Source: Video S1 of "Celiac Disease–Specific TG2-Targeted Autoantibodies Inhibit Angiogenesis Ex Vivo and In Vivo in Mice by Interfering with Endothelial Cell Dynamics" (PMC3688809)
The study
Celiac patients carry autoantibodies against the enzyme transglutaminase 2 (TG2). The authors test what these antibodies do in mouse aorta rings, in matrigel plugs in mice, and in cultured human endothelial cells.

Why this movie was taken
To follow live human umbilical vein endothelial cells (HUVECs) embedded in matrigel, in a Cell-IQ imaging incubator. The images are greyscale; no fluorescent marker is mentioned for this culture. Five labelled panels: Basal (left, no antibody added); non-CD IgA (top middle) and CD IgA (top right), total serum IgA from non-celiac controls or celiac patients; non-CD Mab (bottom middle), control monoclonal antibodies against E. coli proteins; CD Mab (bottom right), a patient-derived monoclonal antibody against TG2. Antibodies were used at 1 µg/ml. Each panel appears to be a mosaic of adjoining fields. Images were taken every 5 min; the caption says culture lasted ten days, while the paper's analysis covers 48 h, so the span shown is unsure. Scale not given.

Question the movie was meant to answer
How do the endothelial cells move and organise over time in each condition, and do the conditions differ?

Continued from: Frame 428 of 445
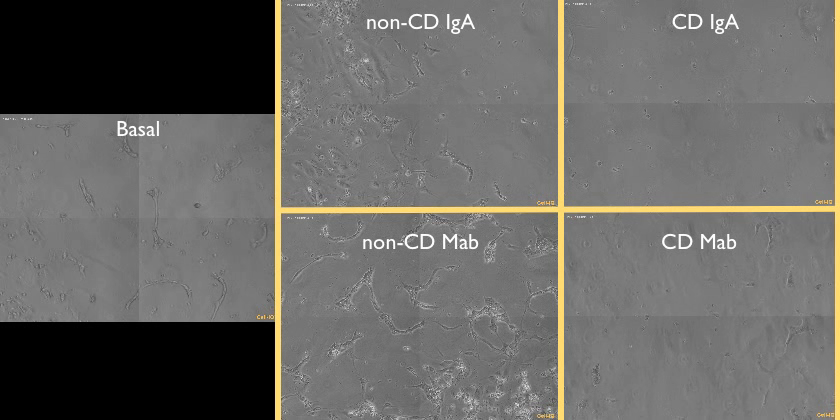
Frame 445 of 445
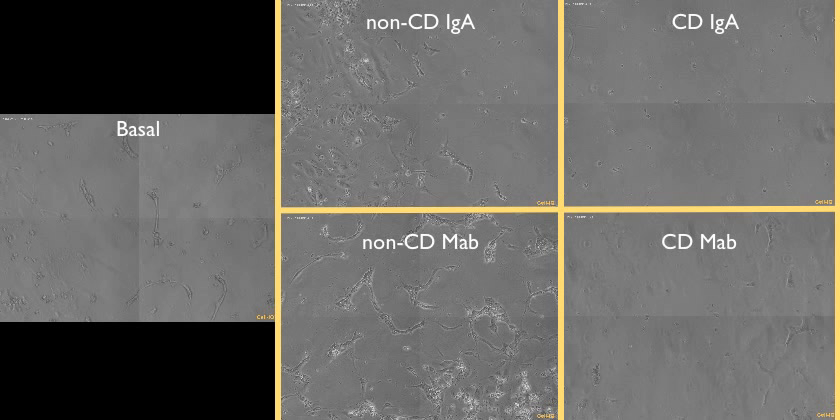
The untreated basal endothelial cells keep their main strands while losing weaker assemblies. The upright strand, the arch and the curved strand beside it persist, though the upright strand's lower end compacts, as expected where cells pull along an anchored cord. Among the small cells gathered to their left, short chains disappear from one picture to the next, about 3 hours later, leaving small cells and faint, thin outlines. Those cells may have let go and flattened, retracted or died; a local focus change could also hide them.

The other four cultures simply repeat their last picture, so this interval cannot compare motility.

At the end, control monoclonal cells have the richest cords, non-CD IgA cells form a crowd with a few cords, CD Mab cells form only a local strand, and the remaining CD IgA cells are scattered. This fits impaired recruitment into cords, perhaps through TG2, but the sparse basal network, unequal densities and the loss of CD IgA cells leave the cause unproven.

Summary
Endothelial cells in matrigel grip the matrix, polarise, crawl to neighbours and pull on shared gel, probably through integrins and myosin, so spindles become cords around cell-poor spaces. Most cells began rounded and single (frame 1). Control monoclonal cells elongated by frame 23; basal cells did so from about frames 31–45 and joined into thin open loops by frame 79. Around frame 117 the field shifted, so the cultures must be compared across it with care. Multicellular cords appeared in the control antibody cultures by frame 179. By frame 257, control monoclonal cells had built a coarse mesh, which coarsened by frame 357, fragmented by frame 411 and was partly rebuilt by frame 428. Non-CD IgA cells built a bent cord, then a crowd advanced from one edge from about frames 220–257. Basal cells kept a few curved strands but lost weaker ones. CD Mab cells formed only local, faint strands from about frame 217; CD IgA cells stayed mostly compact and fell to about half their number. Each picture is held for about five frames. The clock is too blurred to read, but its layout changes in a daily rhythm of about eight pictures, so pictures are roughly 3 hours apart and the movie covers almost eleven days.

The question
The movie answers partly. The cultures clearly diverge: control antibody cells elongate, move and assemble into changing cords (frames 179, 257, 411, 428), whereas most celiac antibody cells stay small and separate. The IgA pair is informative because both began sparse (frame 1). Basal cells began most crowded yet formed only modest strands, so starting density alone does not predict cord formation. This supports reduced recruitment with celiac antibodies, through motility, adhesion or, with CD IgA, survival. It is not a complete block, since CD Mab cells form and re-form some strands. The movie does not show that TG2 is the cause, or whether its activity falls or rises; in other HUVEC work, celiac IgA raised extracellular TG2 activity (PMC3793942). Each condition is one culture, basal differs little from CD Mab in some regions, and 3-hour sampling is too coarse to follow the fastest cells individually.

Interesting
1. Clusters may act as reversible cell stores. Control monoclonal clumps sent out arms, and a loop reduced to threads was re-enclosed within about 6 hours (frames 417–428), perhaps by cells following those threads. I am fairly confident about the remodelling, less about the threads. Nuclear labelling, a VE-cadherin reporter and laser cutting of threads would test it.

2. Both control antibody cultures became more crowded than the untreated one, despite its denser start. The non-CD IgA crowd filled one side while the far side stayed sparse, which favours entry from a denser region; the control monoclonal rise partly coincides with the field change. Antibody preparations might also aid survival or growth, but confidence in that is low. Matched seeding, whole-well imaging, and division and death markers would separate these.

3. CD Mab cells made local strands while CD IgA cells made almost none and dwindled by about half. Serum IgA may bind more TG2 sites or other targets, or harm survival or attachment, or chance encounters may differ. Confidence in the loss is fairly high, in its cause low. Replicates, death markers, dose series, IgA depleted of anti-TG2 antibodies and TG2-knockout HUVECs would test this.

